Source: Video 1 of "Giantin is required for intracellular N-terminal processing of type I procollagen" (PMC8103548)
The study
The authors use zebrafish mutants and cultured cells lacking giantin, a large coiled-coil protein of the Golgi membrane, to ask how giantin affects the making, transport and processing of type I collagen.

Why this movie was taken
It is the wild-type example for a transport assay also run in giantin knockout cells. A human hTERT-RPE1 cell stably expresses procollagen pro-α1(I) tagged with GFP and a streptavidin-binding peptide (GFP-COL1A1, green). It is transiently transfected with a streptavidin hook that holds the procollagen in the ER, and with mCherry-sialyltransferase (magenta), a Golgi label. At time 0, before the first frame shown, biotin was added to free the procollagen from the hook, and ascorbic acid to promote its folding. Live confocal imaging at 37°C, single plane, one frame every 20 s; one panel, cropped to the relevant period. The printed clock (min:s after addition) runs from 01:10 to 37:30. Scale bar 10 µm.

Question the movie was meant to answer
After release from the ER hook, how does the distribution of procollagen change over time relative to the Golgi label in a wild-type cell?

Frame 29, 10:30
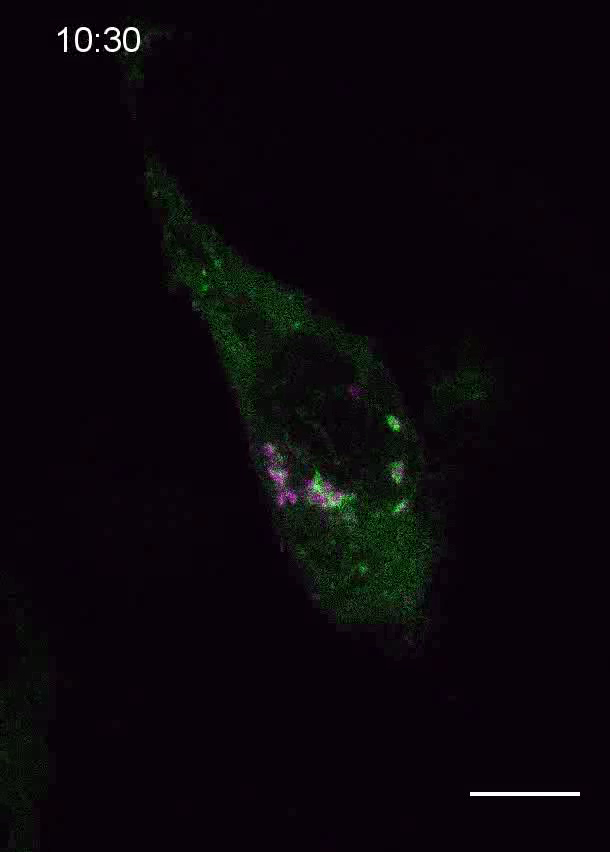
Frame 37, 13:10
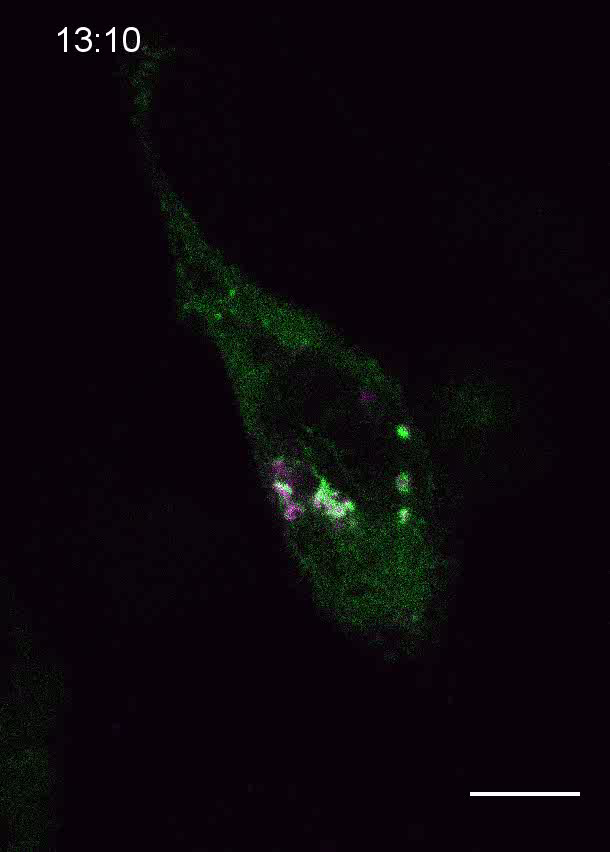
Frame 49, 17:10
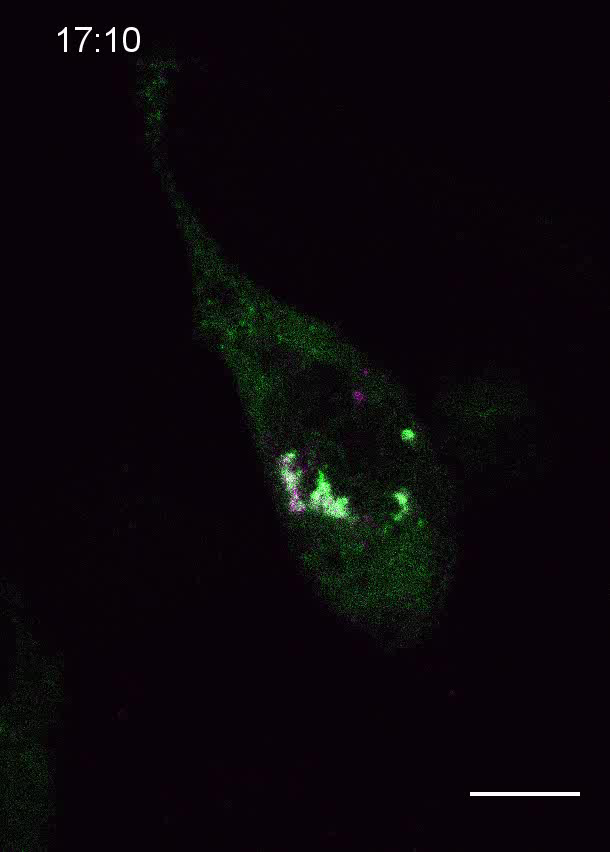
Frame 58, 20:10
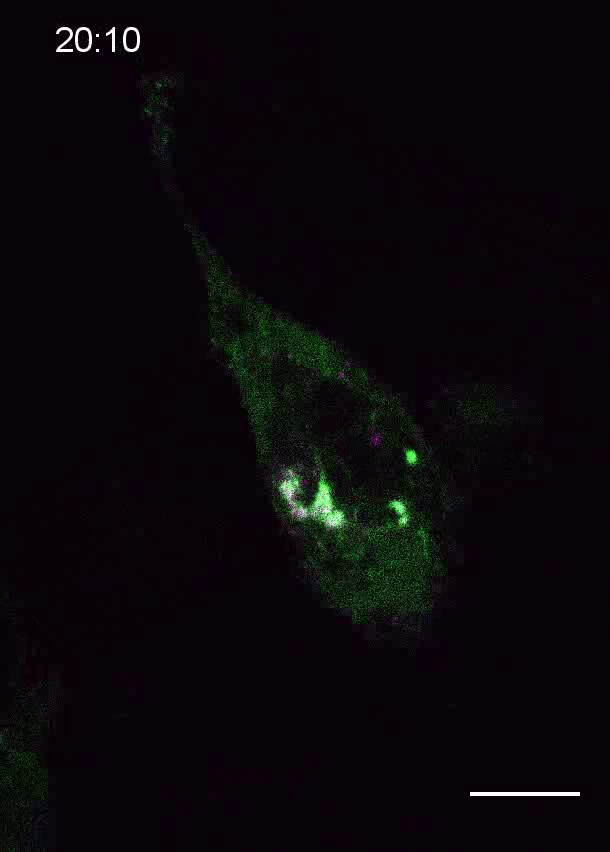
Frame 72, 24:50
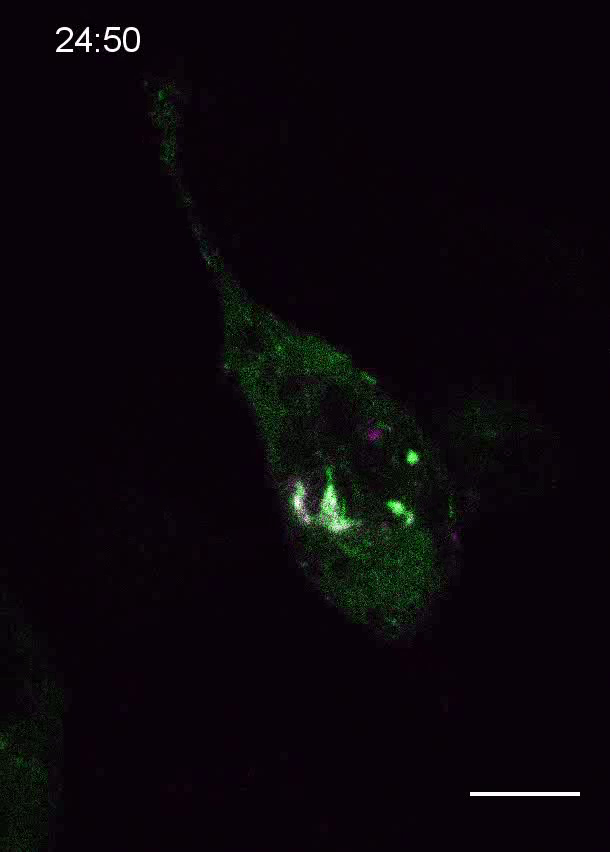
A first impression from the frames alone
Loading and emptying run in opposite order: the flank fills first and holds cargo longest, while the cell-edge part fills last and becomes enzyme-dominated first. Seen: cargo appears at the flank at frames 19-20, in the compact part at about frames 21-22 and in the cell-edge part from about frame 25, which is widely filled only by about frame 49. From about frame 94 the cell-edge part again shows sialyltransferase-rich stretches, while the flank elements and the knob stay cargo-rich. Inference: residence time is not one constant for the whole Golgi. Ribbon-connected membrane may export or redistribute cargo better than isolated elements, or flank elements may keep receiving cargo from adjacent exit sites. A single-rate, first-in-first-out Golgi would not predict this order.

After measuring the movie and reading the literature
Golgi parts fill unevenly; reversed emptying not shown
In one cell, a collagen precursor filled the central Golgi and an outlying piece faster than the part at the cell edge, but the edge then lost about the same share of cargo as the centre, and only one of two outlying pieces clearly held its cargo longer.

First, what could not be tested: three-dimensional signal, continued ER supply and more wild-type cells. Everything below comes from one wild-type cell in one plane, plus one giantin-knockout cell.

Procollagen released from the ER does not fill this Golgi evenly. Cargo becomes detectable everywhere within about 40 s (frames 18-20), but the regions then fill at different rates: half-fill is at frame 27 for the upper flank spot, 30 for the compact part and 36 for the edge. The compact/edge difference holds in 9 of 9 mask and boundary settings. 'Flank first' is firm for one of two flank elements; the other half-fills at 27 or 39 depending on the measure.

The edge does not empty first. At the end, edge and compact parts retain 0.63 and 0.65 of their peaks, a difference of -0.02 [-0.07 to 0.03]. Which has the faster loss rate switches with the time window, and the compact part peaks earlier.

Why then does the edge turn magenta again? Its cargo/enzyme ratio never rose much above 1, against about 1.4 in the compact part. Removing the same share of cargo from both regions makes far more of the edge red-dominated: 0.63 against 0.22 at a 30% loss, with 0.53-0.66 against 0.20-0.25 seen late. The fit is approximate: at the measured final loss it overpredicts both values, though not the gap. The edge's enzyme-labelled area also grows about 40% between frames 86 and 100, so movement into the plane may contribute.

'Flank holds longest' is true of one of two elements. The lower pair keeps 0.99 of its summed green, and its bright area does not shrink, so clipping is not the reason; a wider integration gives 0.77. The upper spot drops to 0.64. Both flank elements keep a nearly constant green/red ratio, which speaks for the first reader, but peak green is clipped and the red there may include bleed-through. The lower pair merges and its red sum rises, so fusion, membrane gain, ongoing supply and slow export all remain possible.

In the knockout cell, neither of two unclipped isolated elements held longer than the ribbon (0.79 and 0.80 against 0.87); a third, heavily clipped, reads 0.94.

Fig. 3B shows this cell up to 20:30, with zooms on the compact part only. The nearest paper opened, PMC12237403, shows that residence varies by cargo, not by region. What is seen is staggered filling; its cause is untested. I label the headline an artefact because the reversed order of emptying, edge against compact part, rests on a colour threshold; the lower flank pair's retention is not covered by that label.

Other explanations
1. Real region-specific residence, isolated elements holding longest (about 15-20%). For: F2 retention is not made by clipping; flank green/red flat. Against: F1, equally isolated in this plane, loses like C and E (0.64); 0 of 2 unclipped isolated elements in V2.
2. F2 keeps receiving cargo from nearby exit sites (about 20% for F2). Not separable from slow export: no exit-site marker and ER release continues.
3. F2 gains in-plane membrane or fuses (about 35% for F2). For: two spots merge and its red sum rises to 1.12 while green is 0.99. Against: it would have to balance real loss closely.
4. Focus or membrane movement contributes to the late E change (about 40% as contributor, 10% as sole cause). For: red area grows about 40% over frames 86-100. Against: the brightest-red E core also falls, 1.19 to 0.94.
5. F1 leaves the plane, so its loss is overstated. For: red sum also falls to 0.68. Against: that red may be green bleed-through. Not resolved.
6. Bleaching: does not predict regional differences; red is steady in E and C.

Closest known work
Nearest opened: PMC12237403 (passages read): RUSH cargoes including collagen X in nocodazole ministacks, first-order exit, residence differing by cargo. Same: residence is not one constant and exit is not linear. Differs: compares cargoes, not regions of one Golgi.
PMC12508209 (passages): TGN exit is rate-limiting; no regional comparison in what I read.
PMC4070021 (passages): albumin spreads along the ribbon in seconds, procollagen crosses the stack far slower; compatible with uneven procollagen loading.
PMC3787390 (passages): large aggregates do not exchange between separate Golgis, small cargo does; different system.
PMC11930776 (opening only): procollagen X carriers.
PMC8103548 (source, opened): same cell, Golgi treated as a whole.
Not accessible under the ids I tried: McCaughey 2019 and a Golgi-ribbon/large-cargo paper, so prior reports there are unchecked.
Left as new: a single-cell description of staggered filling within one Golgi, and one flank element that keeps its cargo.

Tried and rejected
Masks using green or red grew with filling and were replaced by red-only masks. Local ER abundance did not explain late edge filling. My own earlier argument that F2's retention could be a clipping effect was tested with threshold areas and rejected. The first V2 element script failed for memory and was rerun. Faint magenta spots F0 and V2 'dim' load little or nothing; their identity is unknown.

